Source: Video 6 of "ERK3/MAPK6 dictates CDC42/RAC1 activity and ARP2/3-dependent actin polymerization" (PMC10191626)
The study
The authors ask what ERK3 (MAPK6), an atypical MAP kinase, does in the actin cytoskeleton and in cell movement, mainly by depleting it in human mammary epithelial and breast cancer cells.

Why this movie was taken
It is one of a pair (Videos 5 and 6) that follows tumour cells inside a living animal. Human MDA-MB231 breast cancer cells expressing GFP (green, marks the tumour cells) were injected into the mammary gland of female NSG mice and grown for 4-5 weeks. The tumour was exposed by skin flap surgery in the anaesthetised mouse and imaged by multiphoton microscopy, as Z-stacks starting at the tumour capsule, every 2 min for about 30 min; images were registered to correct for breathing. The printed clock runs from 0 to 28 min. Single panel; the scale bar length is not stated. The pair shares one caption (control shCo and ERK3 knockdown shERK3); by order this should be the shERK3 tumour, but no label in the frames confirms it.

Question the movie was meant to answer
Do tumour cells in this tissue move or extend protrusions over about half an hour, and how many do so?

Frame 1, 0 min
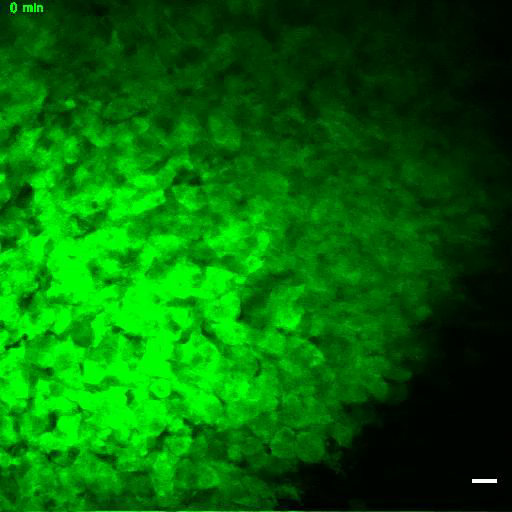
This is a living mammary tumour built from human MDA-MB231 cells, a mesenchymal-like breast cancer line, packed together with unlabelled mouse stroma, vessels and immune cells. To move, such a cell polymerises actin at its front to push out a protrusion, grips matrix or neighbours, and uses myosin to pull its rear along. In intravital work on mammary carcinoma, only about 15% of the cells in a motile field did this (PMC4227649). ERK3 has been linked to breast cancer cell migration, although depleting it in MDA-MB231 cells on collagen made them more spread and elongated without slowing them (PMC4955959). The experiment asks whether cells that have probably lost it (the knockdown is inferred from video order) still protrude or move within half an hour.

At the start the tumour is a dense, cohesive mass. GFP fills polygonal and rounded cell bodies pressed against each other. Some have a dimmer centre, perhaps a nucleus or vacuole, though unfused GFP usually enters the nucleus, and one compact cell shows as a ring around a rounded inner profile. The narrow dark clefts between cells probably hold matrix, capillaries or host cells, and are the likeliest space for a protrusion to enter. At the margin, rounded cells bulge outward. Beside the lower pair a faint GFP-filled tag tapers away from the mass, and a small GFP-bright spot sits in a dark gap at the lower tumour edge. Saturation hides many borders in the interior. One frame gives shape only, so motility is still unknown.

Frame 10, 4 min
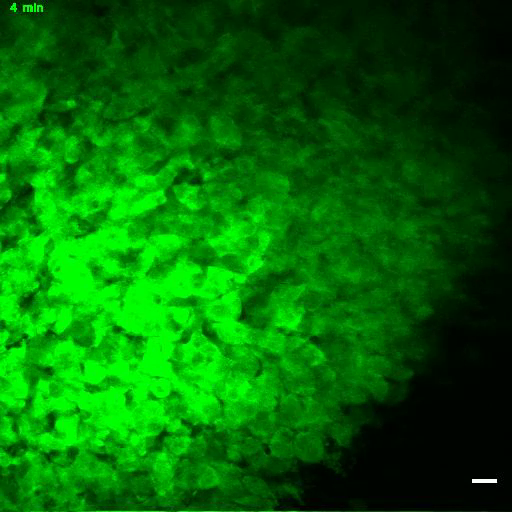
The tumour cells hold their places over these four minutes, and none clearly migrates or extends a protrusion. The ring-shaped cell, its dim neighbour and the clefts between cells keep the same arrangement. The rounded cells at the margin do not advance, and the tapered tag beside the lower pair reaches no further than before.

This argues against the faster kind of movement among the cells that can be followed. In living mouse mammary carcinoma, fast-locomoting tumour cells averaged about 1.2 microns per minute (PMC4227649), so one here would have shifted by several microns against its neighbours. The slow class in that study, at most a quarter of a micron per minute, could still be too small to see. Tight packing and adhesion to neighbours and matrix probably help hold the cells in place, so this stillness cannot yet be credited to loss of ERK3.

Around the dark gap in the upper interior, some cell outlines sharpen slightly, but several neighbours change together, which fits a small depth shift better than actin-driven extension. Fine protrusions within the saturated interior could be missed.

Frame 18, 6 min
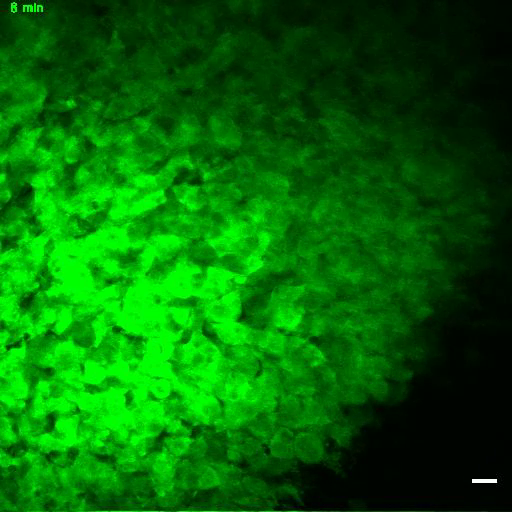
The tumour cells still hold their positions through 8 min, the time on this frame's own clock, and none makes a clear advance or keeps a new protrusion. The ring-shaped cell stays against the same neighbours, the dim cell above it keeps its bright partner, and at the margin neither the rounded cells nor the tapered tag reaches further out. A growing protrusion would carry GFP-filled cytoplasm into a cleft and keep extending. Instead, the clefts around the dim cell only gain a little contrast together as the brightest GFP eases slightly, which fits a slight change of signal or imaging depth better than separate actin-driven extensions.

Eight minutes further weakens the case for fast locomotion among the cells that can be followed. A cell at the average fast speed would have travelled about 9 microns, half a cell width or more if these cells are of typical size. Slow crawling is not excluded: at a quarter of a micron per minute, a cell would have moved only about 2 microns by now. Adhesion and crowding remain probable restraints, and a role for ERK3 loss cannot be judged without the control tumour.

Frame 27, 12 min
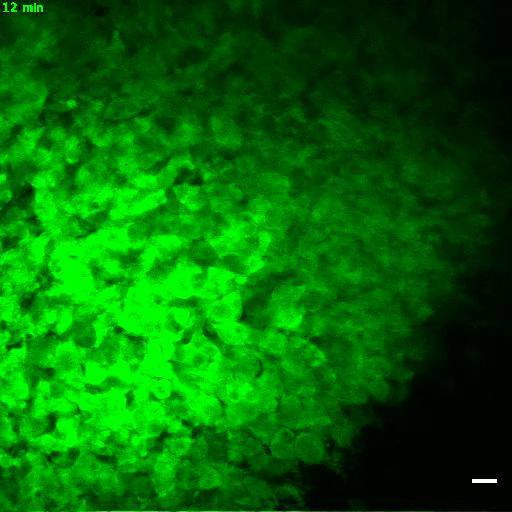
The tumour cells remain locked in their neighbourhood through 12 min, with no clear migration or sustained protrusion. The ring-shaped cell keeps the same contacts, the dim cell stays wedged beside its bright partner, and the rounded cells at the margin do not leave the mass.

The one event of this interval is passive. At 10 min the cells along the lower margin, with the tapered tag, slide sideways together by about a tenth of a cell width, and by 12 min they are back. Crawling cells would move separately and would not all reverse within two minutes, so residual breathing movement of the tissue is the likelier cause.

The longer interval now bears on slower crawling too. A cell advancing steadily at half a micron per minute would have covered about 6 microns, roughly a third of its width if these cells are of typical size, and the cells that can be followed show no such shift. Slower or intermittent crawling remains possible. Actin may still turn over inside these cells, since GFP marks the cell body and not actin itself.

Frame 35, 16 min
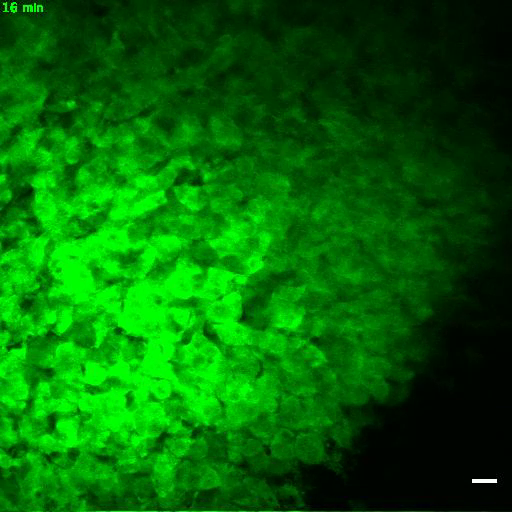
The tumour cells still hold their places at 16 min, but two thin GFP-filled processes at the lower edge now become longer to the eye. The tapered tag beside the two rounded marginal cells gains a faint, narrow tip. In a dark gap further along the edge, the small bright spot now continues as a thin strand toward the border of the imaged field. The cell bodies next to both stay put, so these are not carried by whole-cell movement.

Each could be an actin-driven protrusion filling with cytoplasm. Against simple tip growth, the far part of the strand brightens in place almost together with the near part, and both processes lengthen at about the same time in the same part of the tumour. A slow tilt or depth shift that brings existing processes into view would do the same, so neither counts yet as a new protrusion.

Elsewhere the ring-shaped cell keeps its neighbours and the dim cell stays beside its bright partner. A cell crawling steadily at half a micron per minute would by now have moved nearly half its width, so sustained crawling at that speed is unlikely here. Contacts with neighbours and matrix probably hold the cell bodies in place. Whether ERK3 loss contributes still needs the control tumour.

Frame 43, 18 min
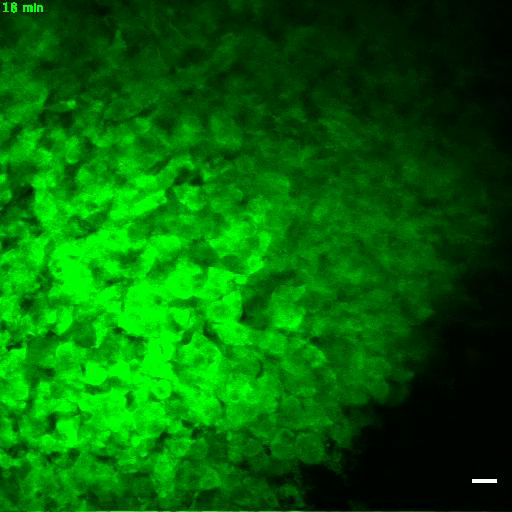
The tumour cell bodies do not visibly change position over these two minutes, while the two thin processes at the lower edge persist. The narrow tip of the tapered tag stays out beyond the rounded marginal cells, and the strand in the nearby gap grows a little brighter along its far part. By now the tag reaches about a quarter of the ring-shaped cell's width further than at the start.

Persistence matters, because a cell needs protrusions that last if it is to grip matrix and pull itself forward. These two have lasted across two stacks, yet the cells beside them have not followed, so they show no traction. They could be small exploratory protrusions, or older processes tilted into the sampled depth.

Among the interior cells that can be followed, the ring-shaped cell keeps its contacts, the dim cells stay wedged between their bright neighbours, and no clear process enters the clefts. Blebs and small ruffles, which in other cells can form and retract within a minute or two, could come and go between stacks, or be hidden where GFP saturates. The cells may still be remodelling their cortex, but it has produced no net advance in those that can be followed.

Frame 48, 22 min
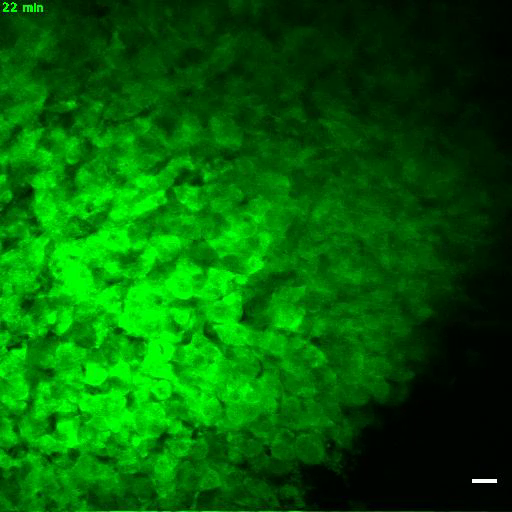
The tumour cells stay in place through 22 min, and none that can be followed crawls. The ring-shaped cell keeps its neighbours, the pointed bright cell beside the dim one still tapers into the same gap without lengthening, and the rounded cells at the margin remain attached. The tapered tag keeps its narrow tip and the strand in the nearby gap stands out more, but the cells next to them do not follow.

The longer record now bears on slower crawling: a cell moving steadily at a quarter of a micron per minute, the top of the slow range measured in living mammary carcinoma (PMC4227649), would have covered about 5 microns, and no such shift appears. Cells that pause, or that move along the imaging axis, could still escape notice.

GFP starts to dim in this interval, by about 5% in tissue that was never saturated and had been steady until 18 min. Clefts and outlines in the interior gain contrast mainly because fewer cells now saturate, not because cells shrink or round up. A fall by the same fraction in bright and dim cells is likelier to be lost signal or a depth change than contraction or cell death. The cells probably keep enough adhesion and cortical tension to hold their shapes, but whether ERK3 loss contributes remains open.

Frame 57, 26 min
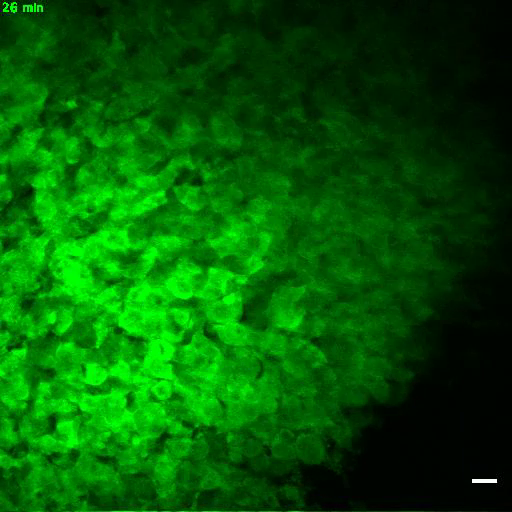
The tumour cells still do not crawl at 26 min. The ring-shaped cell and the pointed cell keep their contacts, and the clefts around them stay open. At the lower edge, the narrow tip of the tapered tag and the strand in the nearby gap have now lasted about ten minutes, without any cell body following them.

GFP dims by about another tenth across the mass, and the saturated interior now resolves into separate cells with borders and dim centres. This partly opens the earlier blind spot: the newly visible cells show no obvious long process pushing between neighbours, although their earlier behaviour remains hidden. Bright and dim cells lose nearly the same fraction and keep their outlines, so GFP is not leaking from dying cells. Bleaching is a poor explanation too, because it would have begun with the first stack, whereas unsaturated tissue stayed steady until 18 min and then dimmed ever faster. A change of depth or optical coupling in the exposed tissue is likelier.

The cell just above the ring-shaped one shows a thin dark bar across its bright body, faintly visible since the early stacks. It could be a folded nucleus or a plate of condensed chromosomes seen edge-on.

The cells probably balance cortical tension against adhesion in this crowded tissue. Their stillness fits low motility after ERK3 loss, but crowding alone could produce it.

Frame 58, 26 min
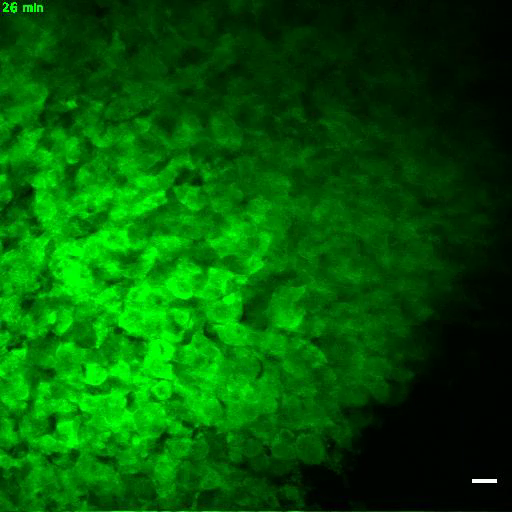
The tumour cells show no change here, and none could be expected: the clock still reads 26 min, so this is the same moment shown again. The ring-shaped cell, the pointed cell and the rounded marginal cells match in every contact and outline, which adds no evidence for or against motility.

The dim upper flank of the tumour does show how far the conclusion reaches. Few GFP-filled cells there have a sharp border, probably because they lie deeper or beneath capsule and stroma, though weaker GFP expression is also possible. The coarse pattern of brighter and darker cells in this flank has nevertheless kept its arrangement since the start, so whole cells are not streaming through it. A slender protrusion there could go unseen. In other mammary tumours, motile carcinoma cells were followed next to collagen fibres, macrophages and vessels (PMC4227649), so fine protrusive activity in this poorly resolved flank remains untested.

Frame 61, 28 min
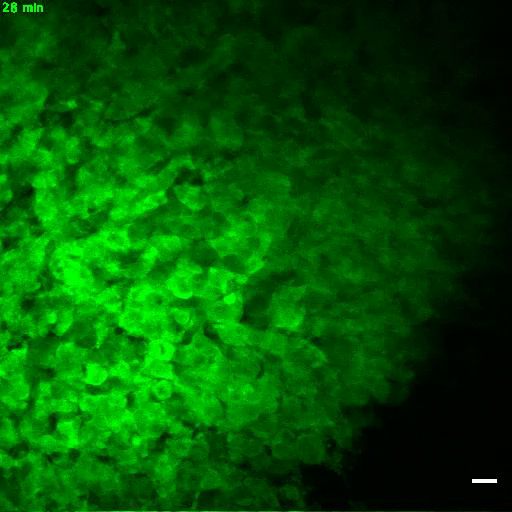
The tumour cells end the recording where they began it: over these last two minutes none that can be followed crawls. The pointed cell's tip reaches no further into its gap, the ring-shaped cell keeps its neighbours, and the tapered tag and the strand at the lower edge stay out without a cell body following. GFP falls again, so the ring, two dim rounded profiles among bright cells and a small GFP-rich body beside the large dark gap stand out more. Their positions do not change, and easing saturation explains the added contrast. The dim profiles could be low-GFP tumour cells or unlabelled host cells.

For the movie's question, no cell that can be followed translocates. Over 28 min the tissue drifts together by about 2 pixels, and against that drift nine-tenths of the cell-sized patches move less than about 6% of the ring-shaped cell's width. At the average slow speed in living mammary carcinoma, 8 microns per hour (PMC4227649), a crawling cell would have advanced nearly 4 microns, which should show if the ring-shaped cell is 10-20 microns wide. Protrusion is less clear: the two thin processes are candidates, but a depth shift could have revealed them. Movement at the lowest reported speeds, brief blebs and fine processes in the upper flank remain untested. Weak protrusion after ERK3 loss could explain the stillness of the cell bodies, but so could crowding and adhesion.

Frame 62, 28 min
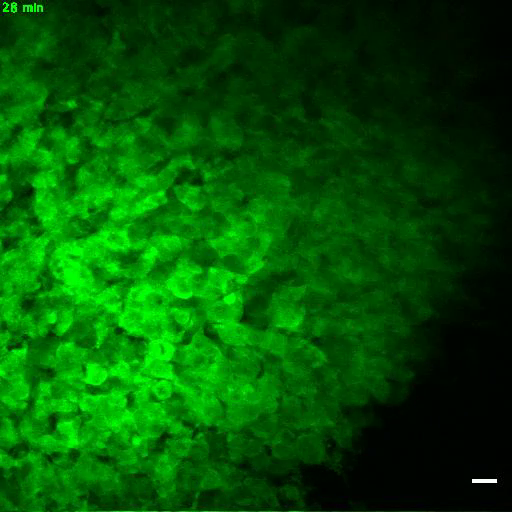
The tumour cells show no change here: the clock still reads 28 min and every outline matches, so this is the same moment repeated and adds no evidence about movement.

The held frame shows that shape alone cannot tell us which cells are motile. A few cells in the interior taper to a point between their neighbours. Such a taper could be a stable, adhesion-anchored process, or simply a cell moulded by crowding. Only a tip that advances would report actin-driven extension. The interior tips did not. The two thin processes at the lower edge became longer to the eye after 12 min, but their timing leaves a depth shift possible.

The absence of crawling covers only cells traceable in this view, and the speed limits assume typical cell sizes because the scale is not stated. In living mammary carcinoma, about 15% of cells were motile in fields where movement was found (PMC4227649), so a field of this many cells with such activity should contain several. Many regions may have none, however. Low motility after ERK3 loss therefore remains plausible, but one field cannot prove it.

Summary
This tumour is a crowded mass of GFP-expressing human breast cancer cells with unlabelled spaces between them, probably matrix, vessels and host cells. To crawl, such a cell must push its front out with actin, grip its surroundings and use myosin to bring up its rear. From 0 to 12 min, the traceable cells kept their neighbours. At 10 min the lower margin slid sideways together and returned, probably with breathing. Between 12 and 18 min two thin GFP-filled processes at the lower edge became longer to the eye and then persisted to 28 min, but no cell body followed them. GFP in unsaturated tissue was steady until 18 min, then fell about 20% by 28 min at an accelerating rate, in bright and dim cells alike. This fits a change of depth or optical coupling better than bleaching or cell death, and it let more interior cells be resolved. Contacts, crowding and cortical tension probably hold the cells in place. Their actin may still turn over, but GFP does not report it.

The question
Partly answered. No cell that can be followed moves from its place: against a shared tissue drift, nine-tenths of the cell-sized patches shift by less than about 6% of the ring-shaped cell's width in 28 min. Slow-locomoting cells in living mammary carcinoma average 8 microns per hour (PMC4227649), and such an advance should have shown here if the ring-shaped cell is 10-20 microns wide. For protrusions the count is zero to two. A tapered tag beside the rounded marginal cells gains a narrow tip, about a quarter of the ring-shaped cell's width. A strand also appears from a bright spot in a nearby gap. Because both appear together, and the strand brightens along its length, a depth shift could have revealed them. The paired movie, presumably the control, changes its pattern far more, but it dims on one side while brightening on the other, so much of this is probably depth or tilt and cannot be read as greater motility. Low motility would fit ERK3 loss, but the condition is inferred. In culture, depleting ERK3 in this cell line did not slow the cells (PMC4955959).

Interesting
The ring-shaped cell encloses a rounded profile from the start, and the cell just above it carries a thin dark bar that keeps its place. The ring could hold a nucleus, a vacuole or another cell. Condensed chromosomes seen end-on and edge-on would give a ring and a bar. Confidence in the shapes is moderate, in mitosis or cell-in-cell structure low. Membrane and DNA labels in full Z-stacks would distinguish these.

Dim rounded profiles sit between bright cells throughout. They could be tumour cells with silenced GFP, which might also differ in shRNA expression, or host cells. I am fairly sure of the contrast but not of identity. Staining sections for a human-specific marker, GFP, ERK3 and mouse CD45 would test this.

A small GFP-rich body in a cell beside the large dark gap emerges from about 20 min as its surroundings dim. It keeps its place, so it was probably hidden by saturation and not newly formed. It could be a fragment, an engulfed body or a neighbour in the plane. Unsaturated stacks with membrane and death markers would tell.

